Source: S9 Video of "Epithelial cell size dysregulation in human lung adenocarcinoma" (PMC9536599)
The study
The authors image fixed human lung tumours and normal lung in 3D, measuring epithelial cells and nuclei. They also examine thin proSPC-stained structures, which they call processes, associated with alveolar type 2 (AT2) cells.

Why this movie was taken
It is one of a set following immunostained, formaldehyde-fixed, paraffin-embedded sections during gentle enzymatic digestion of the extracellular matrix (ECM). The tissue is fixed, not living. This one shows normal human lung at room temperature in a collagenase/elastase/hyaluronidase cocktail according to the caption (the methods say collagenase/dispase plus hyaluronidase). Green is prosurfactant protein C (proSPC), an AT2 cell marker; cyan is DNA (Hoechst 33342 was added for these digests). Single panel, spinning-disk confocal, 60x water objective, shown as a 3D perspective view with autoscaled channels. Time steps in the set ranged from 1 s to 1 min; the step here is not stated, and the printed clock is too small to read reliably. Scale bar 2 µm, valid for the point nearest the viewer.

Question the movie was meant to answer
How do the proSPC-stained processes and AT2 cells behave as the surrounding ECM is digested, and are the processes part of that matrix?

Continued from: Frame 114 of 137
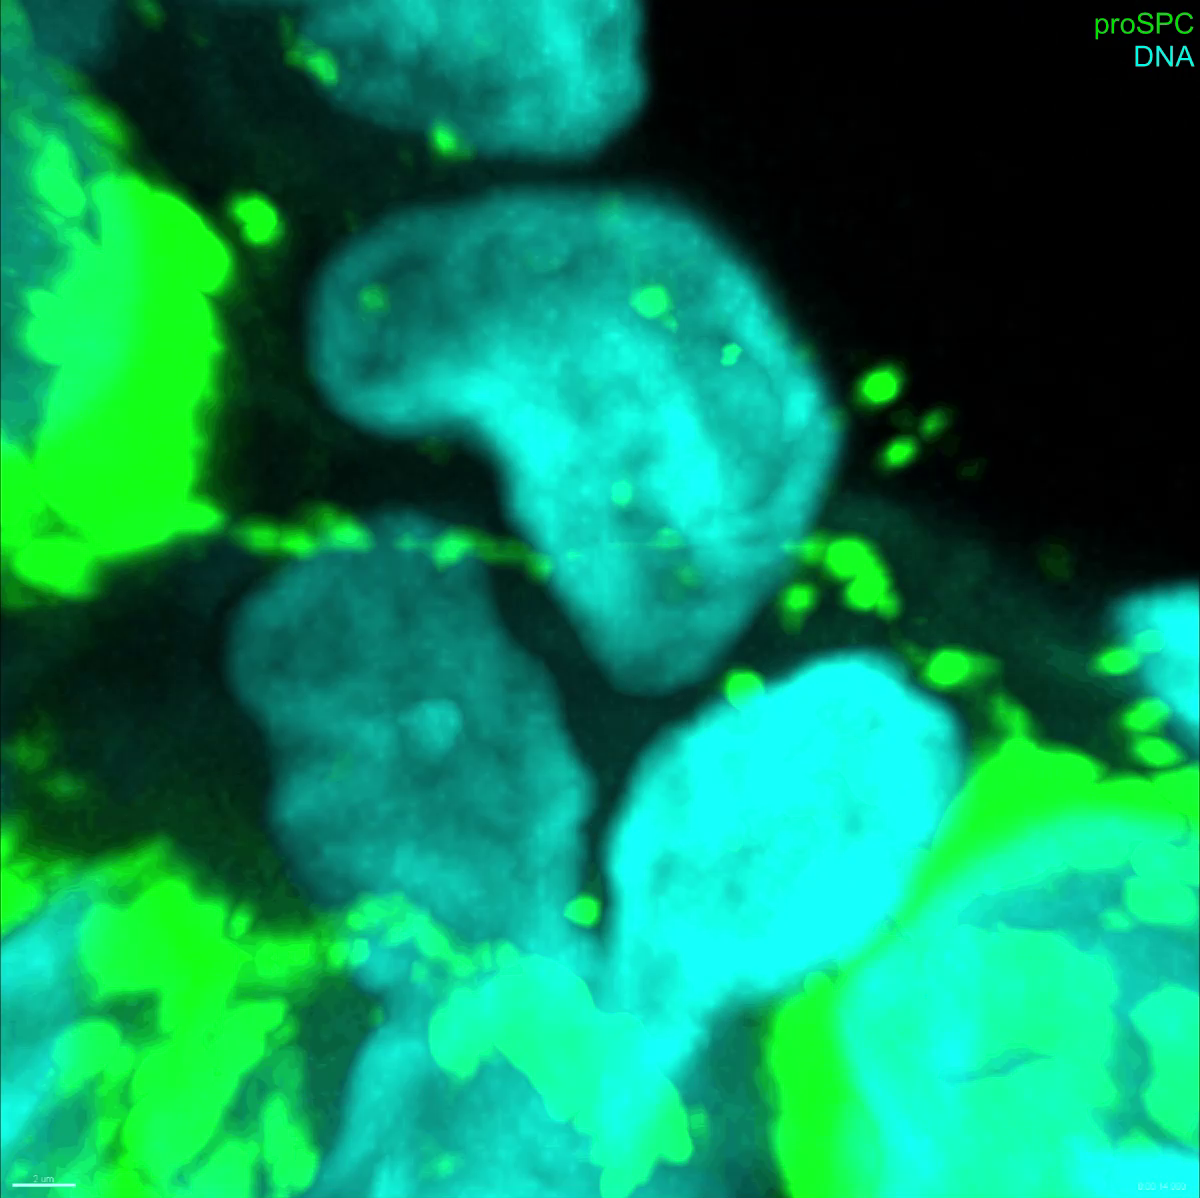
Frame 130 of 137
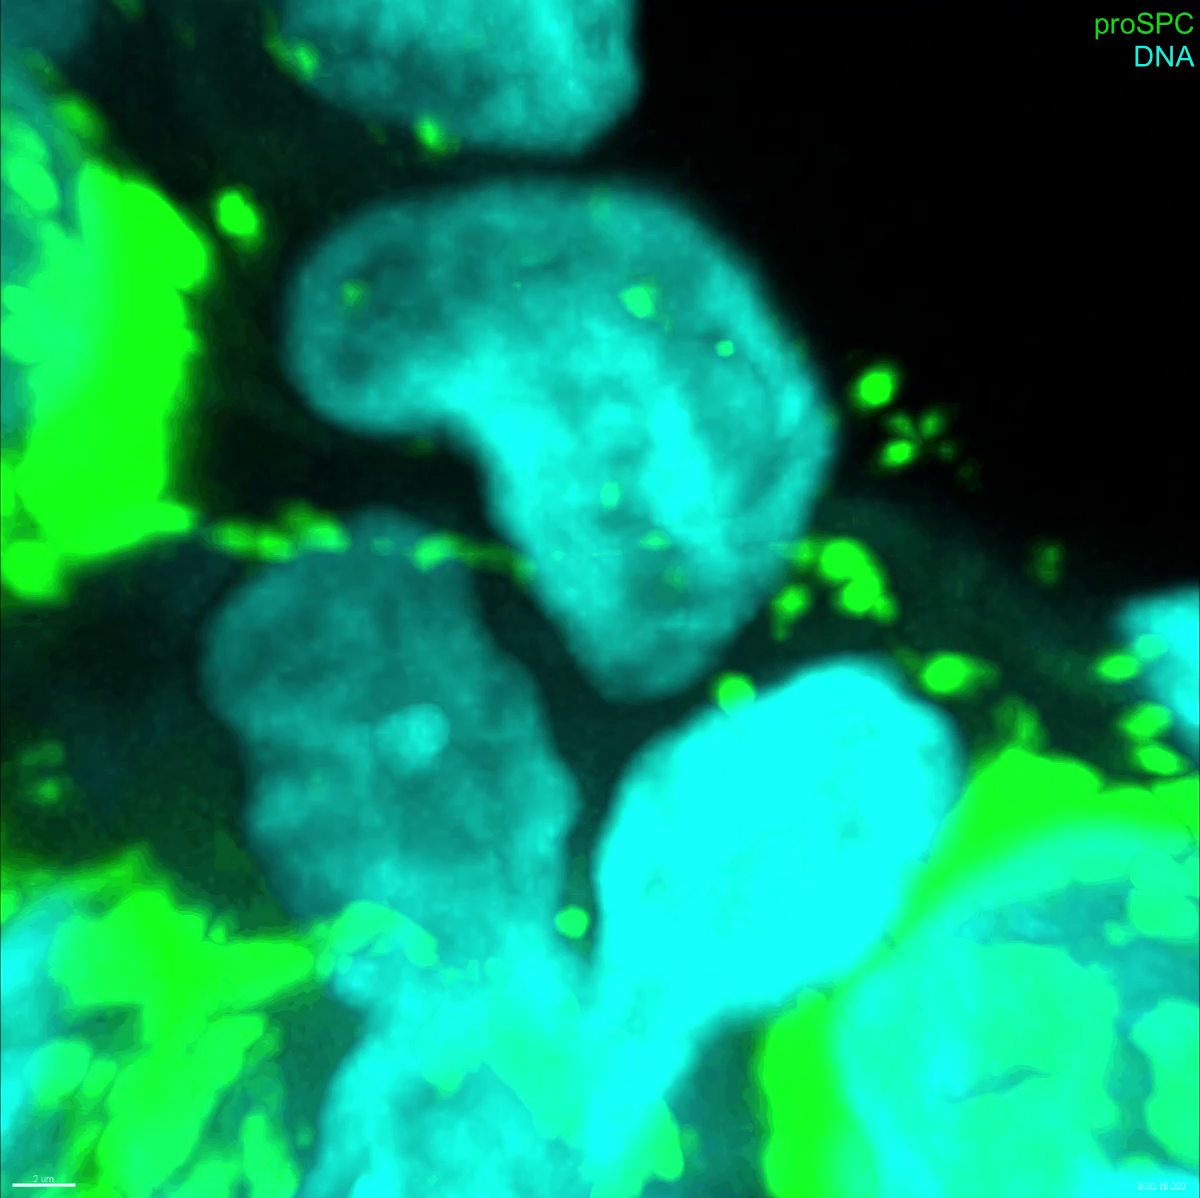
The proSPC lobe of the lower AT2 cell thickens into a smooth finger about 3 µm long, its tip now beside the small puncta at the neighbouring deposit. It stays joined to its cell, so this looks like loosened or newly exposed AT2 content rather than a freed fragment; depth change remains possible. The rest of the wall keeps shifting and enlarging without visible release of AT2 cells. The strand lengthens by 3-4%, the indented nucleus by about 3%, and the gaps between nuclei do not reopen, so simple approach toward the viewer still does not suffice. The root contact and bead order persist.

The punctum beside the strand's AT2 cell loses its notch but now travels with the cell edge, holding its distance. This weakens my suggestion that it was working loose; it is probably tethered, and its shape may change with depth.

Beside the airspace the established puncta keep their positions, while small additional ones become distinct among them and a dim one strengthens nearby. They could be settling fragments or material coming into focus. The proSPC deposit over the lowest nucleus is largely lost beneath intensifying DNA signal, which can hide it without any dissolution.

The strand's persistence fits an AT2 extension, but with no visible matrix breakdown this remains a weak test against a fibre.

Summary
In life, AT2 cells make proSPC and process it on the way to lamellar bodies for surfactant release. Here the cells are fixed, so only mechanics, dye binding and optics can change. At frame 1, a beaded proSPC strand about 17 µm long runs from one AT2 cell past neighbouring nuclei to larger puncta near another. By frame 42 the wall had drifted with its cells and strand intact. From frames 66 to 130 it kept shifting and enlarging, and the Hoechst signal strengthened. Between frames 100 and 114 a proSPC-rich lobe about 3 µm long appeared at the lower AT2 cell, thickening into a finger by frame 130, while a punctum beside the strand's AT2 cell moved about 0.5 µm outward. Overall the strand lengthened by about 28% and the indented nucleus enlarged by about 27%, so the strand as a whole was not selectively stretched. Yet its far part lengthened more than its root part, and its middle bow flattened. The gap above the indented nucleus closed from about 2.5 to 1.5 µm, so uniform magnification is insufficient; tilt, depth change or nuclear swelling probably contributes. No AT2 cell visibly detached. The movie holds 15 distinct images for about eight frames each, two of them for twice as long; these holds are not pauses. The printed clock counts 0 to 16 s, one second per time point, as in two companion digests, so it may be only a nominal counter.

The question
Partly, and weakly. The strand keeps its root contact, bead order and terminal puncta from frame 1 through frames 42, 66, 114 and 130, moving with its AT2 cell. That fits an AT2 extension and argues against a fibre that these enzymes quickly dissolve. Its crossing over the indented nucleus becomes very faint by frames 114 and 130. Brighter DNA signal hides part of it, but depth change or local proSPC loss may contribute, so full continuity is not shown. The matrix is unlabelled, its breakdown is not evident, and there is no enzyme-free control. A resistant or undigested fibre carrying proSPC remains possible. The companion S12 movie, whose caption identifies autofluorescent ECM strands diverging from a proSPC/CK7 process, supports a distinct process there but cannot identify this strand. The AT2 cells move with the wall and are not visibly released; the lower cell's new lobe is the clearest possible sign of loosening.

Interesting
1. The nuclei enlarge while the gap above the indented nucleus narrows (frames 1 to 130). Digestion may let crosslinked nuclei swell, but tilt, depth and brighter edges could mimic this. Low confidence in swelling. Test: nuclear volumes from calibrated, unscaled stacks, with and without enzymes.

2. The lower AT2 cell's lobe replaces separate puncta between frames 100 and 114 and thickens by frame 130. Loosened compartments may be sliding outward, or hidden material may have entered the view. Low to moderate confidence in loosening. Test: membrane labelling and full stacks through this step.

3. The strand's terminal puncta continue as a broken trail toward a short projection of the far AT2 cell, best seen in frames 1 and 42. This could be a bridge between two AT2 cells, or aligned surfactant remnants. Low to moderate confidence. Test: membrane and actin labelling, then correlative electron microscopy.

4. A bright DNA focus, roughly 2 µm across, is faint in the nucleus below the strand at frame 66 and clear by frames 114 and 130, as that nucleus roughly doubles in brightness. Continuing Hoechst uptake is plausible: nuclei in the companion S6 movie also brighten although its caption says the fragment drifts away from the camera. Digestion may improve dye access, or depth may expose the focus. Low confidence in a digestion effect. Test: prestain to saturation, fix the display range, and compare enzyme-free buffer.

